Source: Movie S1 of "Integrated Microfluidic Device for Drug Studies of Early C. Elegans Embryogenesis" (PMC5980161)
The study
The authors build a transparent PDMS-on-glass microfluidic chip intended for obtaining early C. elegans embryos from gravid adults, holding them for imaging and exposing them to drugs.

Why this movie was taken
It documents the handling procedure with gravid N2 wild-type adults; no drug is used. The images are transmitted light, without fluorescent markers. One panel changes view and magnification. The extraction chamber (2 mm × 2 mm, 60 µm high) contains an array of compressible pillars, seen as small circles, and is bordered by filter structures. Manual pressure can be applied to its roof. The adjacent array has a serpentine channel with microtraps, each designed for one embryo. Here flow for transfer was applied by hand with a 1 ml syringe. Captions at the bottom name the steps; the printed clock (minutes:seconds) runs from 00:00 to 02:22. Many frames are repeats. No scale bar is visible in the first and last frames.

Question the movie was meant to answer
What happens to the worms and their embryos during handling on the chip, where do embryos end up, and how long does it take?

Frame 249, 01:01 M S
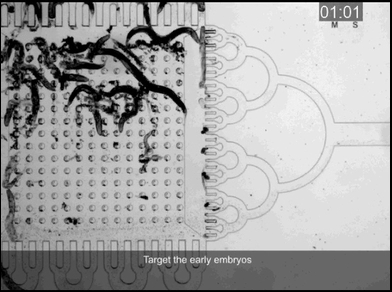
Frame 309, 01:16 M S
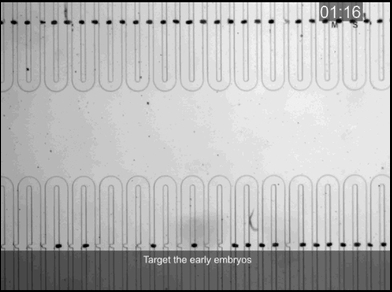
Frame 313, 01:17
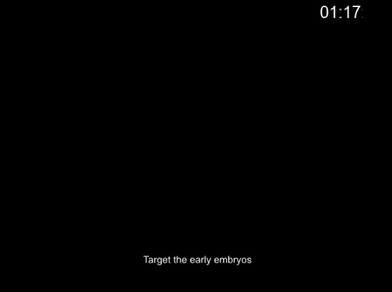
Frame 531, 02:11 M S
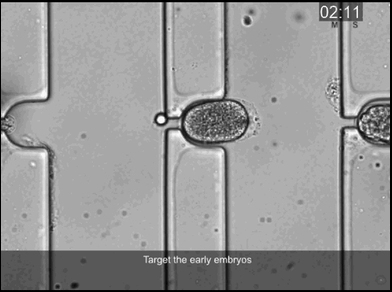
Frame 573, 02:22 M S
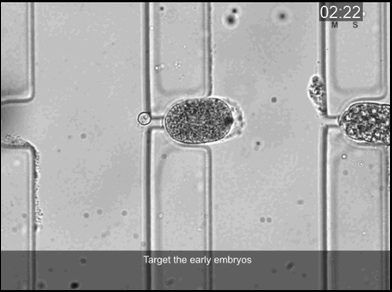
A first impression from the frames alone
At least six trapped embryos are pale, shrunken, vacuolated or partly pushed through the throat, although released ovals looked smooth in the chamber. Notes from the survey record abnormal interiors next to normal-looking neighbours. Known biology: the rigid chitin layer gives the oval shape, while a separate inner layer provides the permeability barrier, which is completed only after fertilization and meiosis. Inference: roof presses or suction at the throat may breach the barrier without deforming the shell, and the youngest zygotes could be the most vulnerable. That would select against the very stages the device targets.

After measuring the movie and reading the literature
Trapped worm embryos go missing before close-up imaging
In one demonstration movie of a chip for worm embryos, 10 of 47 embryos that looked whole in one row of traps are gone in the later close-up of that row, and six others in the row look pale, shrunken or pushed through the trap opening, although many young embryos beside them look intact.

The chip squeezes gravid wild-type worms, sends the embryos along a serpentine channel and parks each in a pocket with a narrow throat. The first reader saw sick-looking embryos in the close-up and suggested that pressing or suction breached the inner barrier, perhaps mostly in the youngest zygotes.

What could not be tested comes first. There is no flow record, dye, hatching follow-up or dissected control, and the filming order rests on captions and an overlaid clock with black frames between passes. The cause is therefore inference. The comparison with 'smooth' ovals in the chamber also fails, because embryos there are unresolved dark spots.

The abnormal embryos are real. Six of 49 objects in row 1 are shrunken, dispersed, collapsed, vacuolated or herniated; four more are pale or granular. They stand beside sharp, normal neighbours in the same frames.

The stronger finding comes from pairing each trap with its earlier low-magnification image, seconds to a minute before by the printed clock. Ten of 47 full ovals in row 1 and 1 of 13 in row 2 are gone. Their earlier darkness equals that of embryos that stayed (20.2 against 19.9), while the debris-only trap reads 5.2. Seven of ten row 1 losses fall within eleven neighbouring traps (permutation p = 0.005). Whether these embryos were ejected whole or burst is not seen; some throats carry remnants, others are clean. One embryo, #48, went from dark oval to pale, partly blurred cloud. Two disrupted embryos were already small at the first pass, and three cannot be timed.

Pressure transients from the hand syringe used here fit best. Several things count against a broad claim. Nothing changes while the stage is still. The loss did not recur in Movie S3, which however begins after loading. The paper reports 94-100% hatching in Table S2, whose array totals match Table S1, which cites this movie. Unfertilized objects, also counted there, may explain some pale ones.

The stage argument is not supported: one-, two- and few-cell embryos are frequent among the intact, lost ones cannot be staged, and losses follow position. A barrier breach is untested; only its biology is established.

The source paper calls wild-type embryos in the traps always healthy and reports immobilization damage only for perm-1(RNAi) embryos. Its Figure 2e appears to be this row before the losses. Mechanical stress in traps is a known worry. What remains is one wild-type array as a new instance of a known problem, mainly a caution about low-magnification counts and manual flow.

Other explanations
1. Damage in pressing or transfer, before trapping (the reader's first option). For: #49 and #39 were already abnormal at the first pass; the six disrupted were paler on average then; torn carcasses fill the chamber. Against: cannot explain traps full and then empty. About 0.35 as main cause of the pale class.

2. Passes shown out of order, the close-up filmed while the array was still filling. For: the empties would simply be filled later; the clock is an overlay. Against: pale #48 and #50 would have to be replaced by intact ovals and sideways embryos re-seated, while landmarks persist; captions and clock give the opposite order. About 0.2.

3. Unfertilized oocytes or inherently dead embryos. For: the supplement counts 3, 5 and 6 unfertilized objects per array; S3 has pale objects from the start. Against: clear shells with shrunken contents (#49, #23); does not explain emptying. About 0.3 for some pale objects.

4. Backflow or dislodging without damage. For: sideways embryos, clustering, clean empty traps. Against: remnants at other throats. Likely for some of the empties; not separable from ejection or rupture here.

5. Focus or illumination artefact. Against: pale and normal neighbours share in-focus frames and stay stable. Below 0.05 for five of the six; higher for #48 and #9, which are partly blurred.

6. Mis-numbered traps. Against: at least seven landmarks and both row ends agree. Below 0.05.

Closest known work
Nearest: PMC5980161 (source, opened). Same device; immobilization stress said to compromise perm-1(RNAi) embryos, wild type said to be always healthy. What is left as new: one wild-type array in which 11 of 60 paired filled traps are later empty and 6 of 49 row 1 objects are disrupted.

PMC4423638 (opened at keyword passages): earlier trap chip; warns that high trapping efficiency goes with higher pressure and undesired mechanical stress on captured embryos. Same concern; no loss or lysis shown in the passages read.

PMC3173474 (opened at keyword passages): permeable embryos are more fragile and cannot be compressed or pipetted; perm-1 RNAi, not wild type.

PMC9943735 (opened at keyword passages): wild-type embryos in hydrodynamic traps; flow rate changes developmental duration; dissection and bleaching can damage embryos. Not rupture or loss.

PMC5603424 (opened at keyword passages): chitin gives the oval shape; the inner barrier forms in meiosis II and is dye-tight by anaphase II. Supports the premise only.

PMC7196560, PMC8433184, PMC12262650: titles and openings only.

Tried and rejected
First low-magnification OD table used a wrong pitch (13.07 px) and misplaced anchors; redone at 13.63 px from detected blobs. A check gave no output and was rerun. Whether pale embryos were already pale at low magnification: inconclusive (p = 0.07). Timing each pale embryo by scaling OD was dropped (two calibrators, nonlinear contrast). Search for change during stationary views: none, which counts against ongoing damage. Recurrence in S3: none found, but not over the same interval. Stage selectivity could not be scored. Row 2 beyond trap 15 is not in the close-up.

